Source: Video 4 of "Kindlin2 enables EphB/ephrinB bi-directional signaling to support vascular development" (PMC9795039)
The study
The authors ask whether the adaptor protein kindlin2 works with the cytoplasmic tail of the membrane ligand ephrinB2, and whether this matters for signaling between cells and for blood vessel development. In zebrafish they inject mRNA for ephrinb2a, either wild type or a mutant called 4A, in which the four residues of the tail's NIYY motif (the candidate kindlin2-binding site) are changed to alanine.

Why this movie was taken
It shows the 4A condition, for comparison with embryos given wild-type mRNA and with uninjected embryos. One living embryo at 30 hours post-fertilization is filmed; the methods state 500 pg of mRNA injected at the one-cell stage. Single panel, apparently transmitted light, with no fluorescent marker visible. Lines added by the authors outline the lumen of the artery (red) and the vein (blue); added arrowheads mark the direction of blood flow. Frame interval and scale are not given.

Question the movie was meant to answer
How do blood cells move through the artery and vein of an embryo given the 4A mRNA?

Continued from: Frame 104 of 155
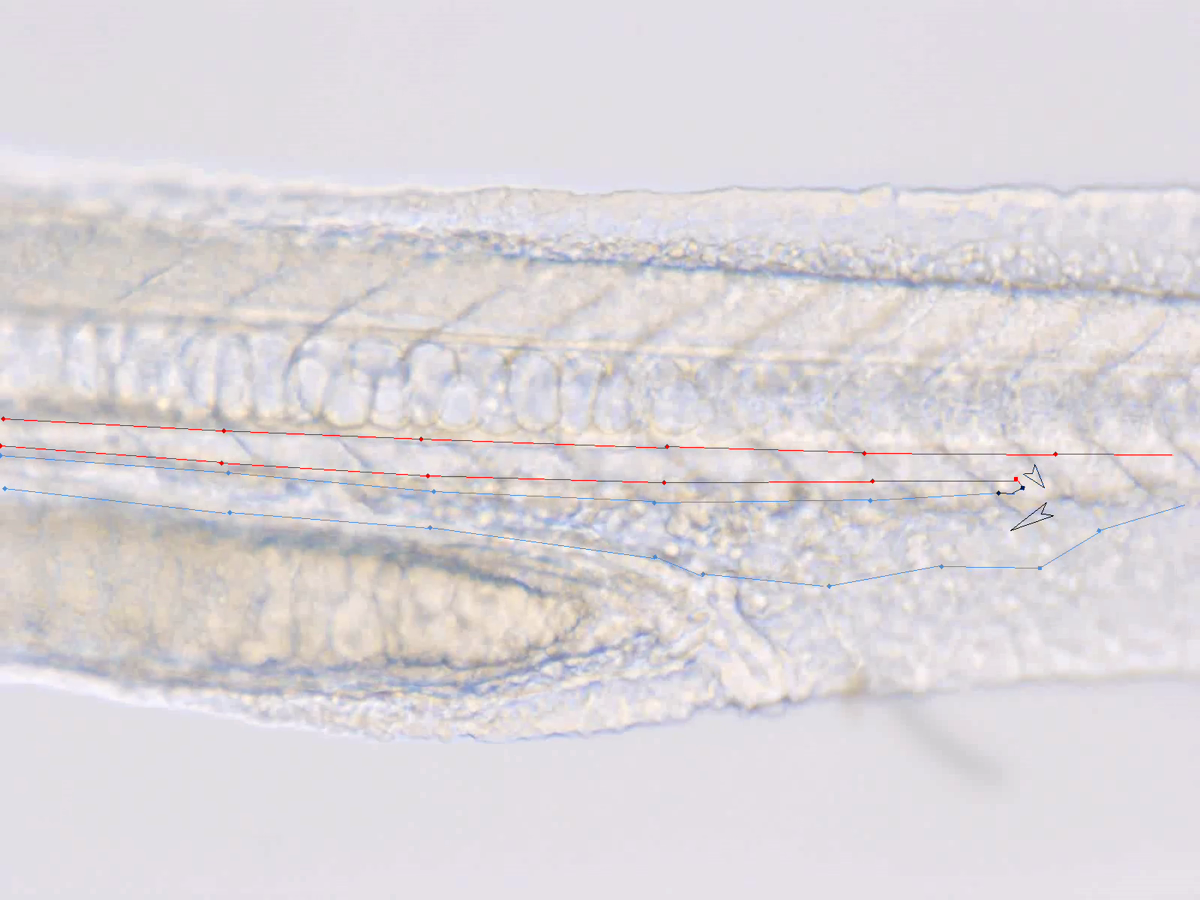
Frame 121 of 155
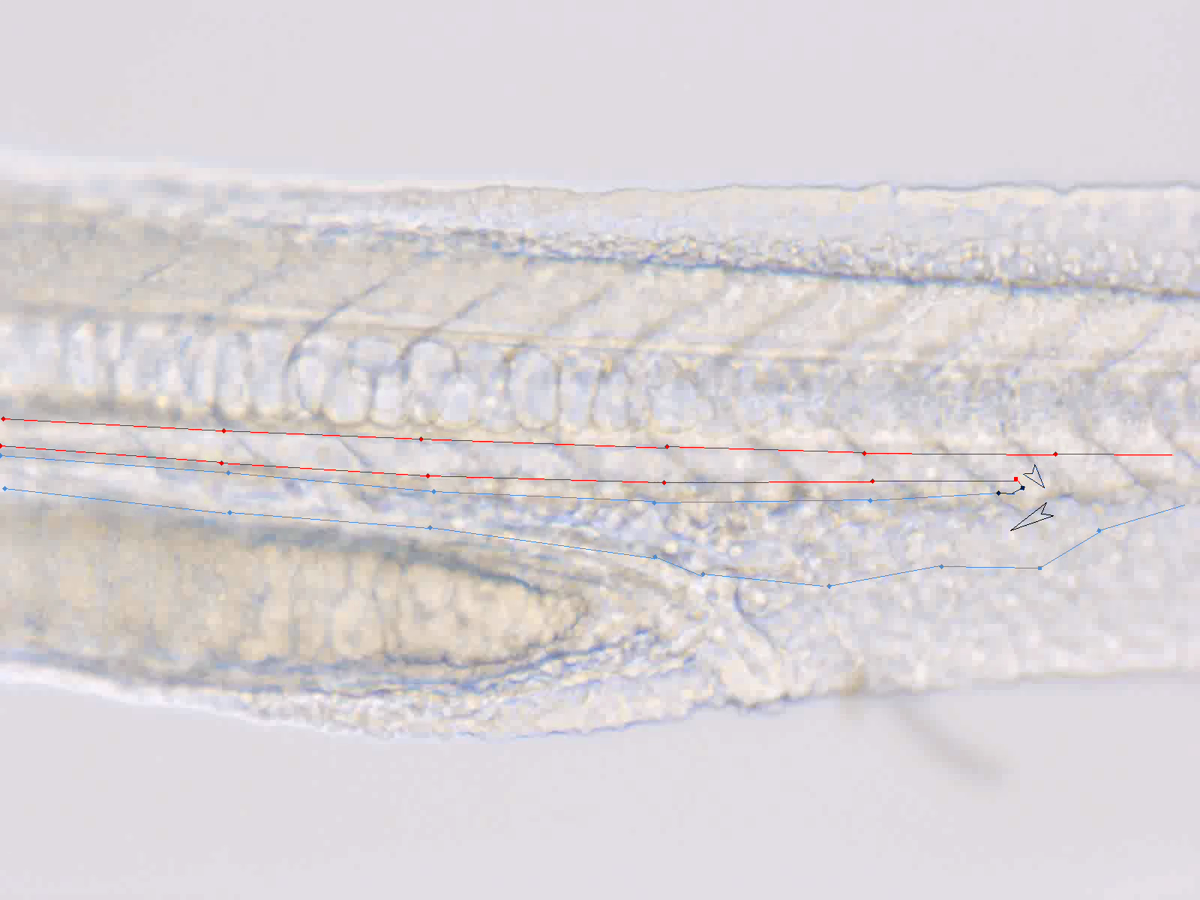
With the body very still, the loop is plain: seven arterial cells can be followed tailward at 0.4 to 0.8 artery widths per frame, and about nine venous cells, most moving headward at 0.2 to 0.5. Arterial speed falls, peaks and falls again, marking one heartbeat. Near the end, an arterial cell reaches the tail end of the artery and bends ventrally toward the vein, so the two vessels are joined there.

Just behind the yolk extension, two cells come to rest side by side against the ventral edge of the vein, and another stops next to them near the end. Others pass headward dorsal to them. This is retention of individual blood cells at one site, seen as they arrive, and it has not closed the vein. Wall contact or a slow-flow pocket could hold them. The remaining packed cells in the widened vein stay put, and their identity is not shown.

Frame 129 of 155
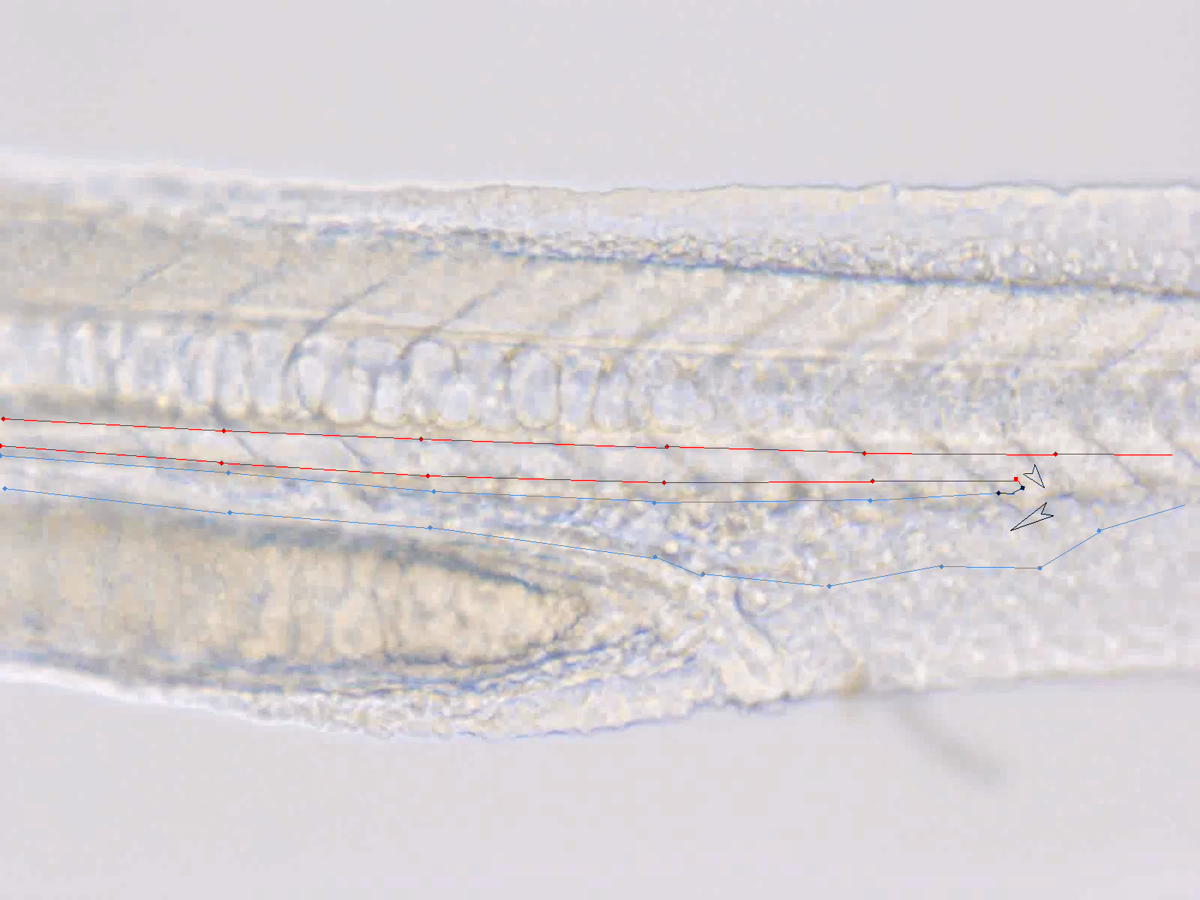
A red cell can be seen passing from artery to vein. It reaches the tail end of the artery midway through, then over the next few frames swings ventrally in an arc into the tail end of the vein. This is direct evidence that the outlined vessels form one circuit. Upstream, an arterial cell covers about six artery widths tailward as the pulse rises from its low point to its peak, and two more cells enter.

About eight venous cells can be followed, most moving headward at 0.15 to 0.35 artery widths per frame. The cells parked against the ventral edge behind the yolk extension do not move with the pulse, so they are probably stuck to the wall or sheltered from the stream. The trunk is almost motionless, so body movement cannot account for these paths.

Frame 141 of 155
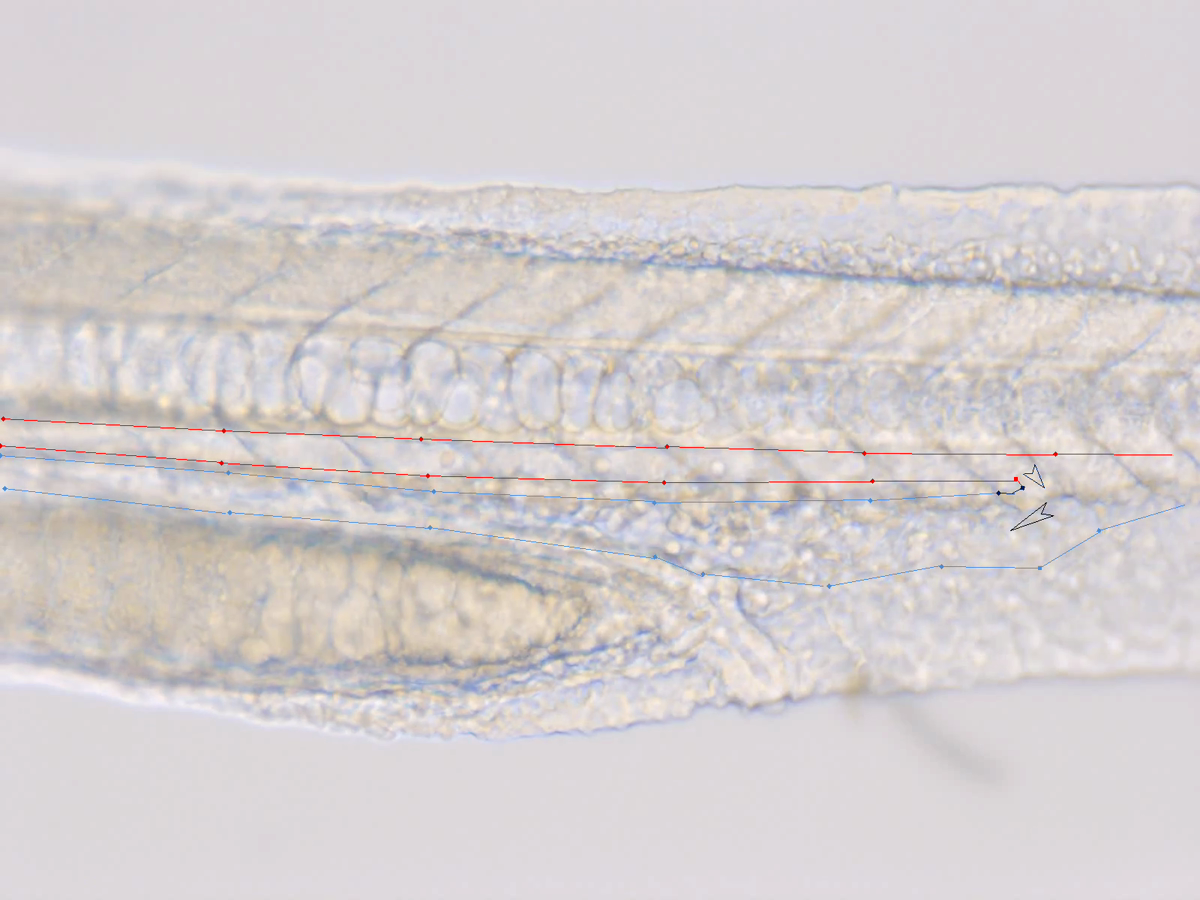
The artery carries at least six cells in this interval, the busiest stretch so far. Three follow one another above the yolk extension, and the leading one advances about eight artery widths tailward. None stops: they slow together in the middle of the interval and speed up together toward its end, the signature of one heartbeat acting on the whole column of blood.

The vein returns about eleven cells, most moving headward at 0.25 to 0.45 artery widths per frame. The cell that swung round from the artery reaches the ventral edge at the tail end of the vein and halts there. Two other cells stay parked behind the yolk extension, and a third slows beside them. Retention thus occurs at particular spots along the venous edge while the stream continues past. This embryo alone cannot say whether the 4A protein affects it.

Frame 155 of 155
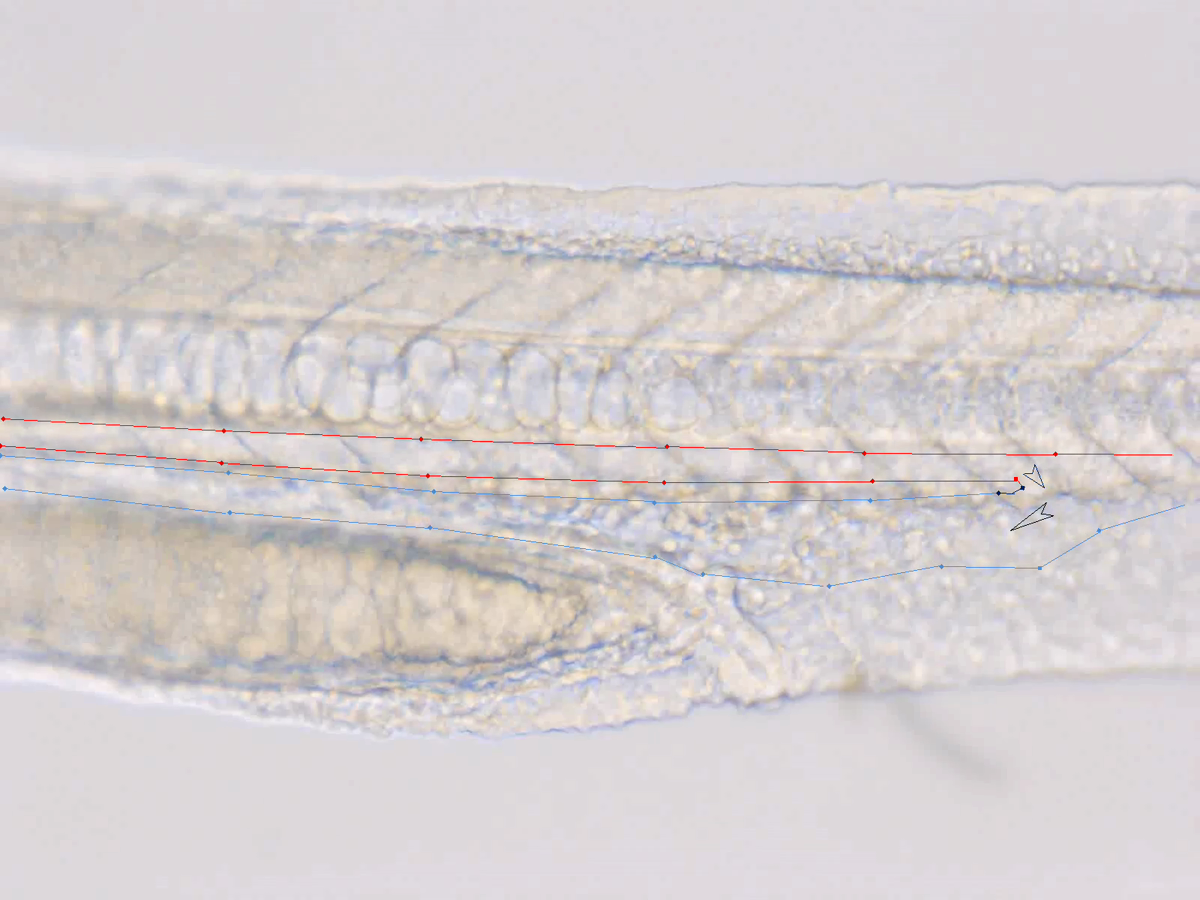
The circuit is still running as the movie ends. The leading arterial cell above the yolk extension moves on tailward at the crest of a beat, and the two behind it follow, so the vessel does not empty; five arterial cells can be followed at 0.5 to 1 artery width per frame. About seven cells can be followed in the vein, most moving headward at a quarter to a half width per frame. One travels along the artery–vein border near the tail, so the rounded shapes there include blood in the dorsal part of the vein.

Of the cells parked behind the yolk extension, one comes loose and moves headward while at least one stays, so retention is reversible. The trunk jitters as a rigid piece, probably from the mount.

Overall, this 4A embryo has an artery and a vein joined near the tail, with pulsatile tailward flow and steadier headward return. Cells are sparse and some pause, but the direction and closure of the loop are normal.

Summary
In a zebrafish embryo at 30 hours, the heart drives primitive red cells tailward through the dorsal aorta, and they return headward through the caudal and posterior cardinal veins. This first trunk loop is normally running by about 26 hours (PMC7518251). EphrinB2 on arterial cells and EphB4 on venous cells help keep the two vessels apart. This embryo received ephrinB2a without its NIYY motif. Its artery and vein stay separate along the trunk and join near the tail.

Single cells move through both vessels from start to finish. About 30 cell paths can be followed in the artery, all tailward, and about 50 in the vein, essentially all headward; a cell that fades and reappears may count more than once. Typical speed is a little over half an artery width per frame in the artery and about a third in the vein. Arterial cells speed up and slow down together about every 14 frames, giving about ten beats in the movie. Cells swing from artery to vein at the tail end (frames 12–20 and 116–134). A few pause along the ventral edge of the vein. The trunk shifts as a rigid piece throughout, most strongly in frames 50–89, which is probably movement of the mount. The frame interval is unknown, so none of this converts to seconds.

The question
Blood cells travel tailward in the artery in pulses, turn ventrally at its tail end and return headward in the vein more slowly and steadily. Frames 104–141 show this best, because the body is almost still. The loop is therefore normal in direction and closed in this 4A embryo, and no shortcut between the vessels was seen in the trunk. The companion movies support this reading: an uninjected embryo has the same turn near the tail, whereas cells rock back and forth in the aorta of an embryo given wild-type ephrinb2a mRNA. This fits a need for the NIYY motif in the circulatory defect, but single embryos cannot establish it, and binding to kindlin2 is not tested here.

One difference remains. Cells are several times sparser in this artery than in the uninjected embryo. A second 4A embryo looks fuller, so sparseness may belong to this embryo and not to the 4A protein.

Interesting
1. Some blood cells stop along the ventral edge of the vein, at its tail end (frames 1–60) and behind the yolk extension (frames 106–155), and some later leave. They could be caught on the wall, or sit in slow pockets of the forming plexus. I am confident that they stop and that some are released, but unsure why. High-speed imaging of a gata1 red-cell reporter with a kdrl vessel reporter would show whether they touch endothelium.

2. One venous cell creeps beside the yolk extension for over a hundred frames (about 28–139) while others pass it. It may be a red cell rolling on the wall, or a macrophage crawling there. Confidence in the slow movement is high, in its identity low. A macrophage reporter such as mpeg1 would separate these.

3. Arterial cells move at unequal speeds, and one overtakes another (around frame 40). Different positions across the lumen would explain this, as would adhesion of the slow cell. Confidence is moderate. Fast optical sectioning of labelled red cells, compared across wild-type, 4A and uninjected embryos, would map speed against distance from the wall.

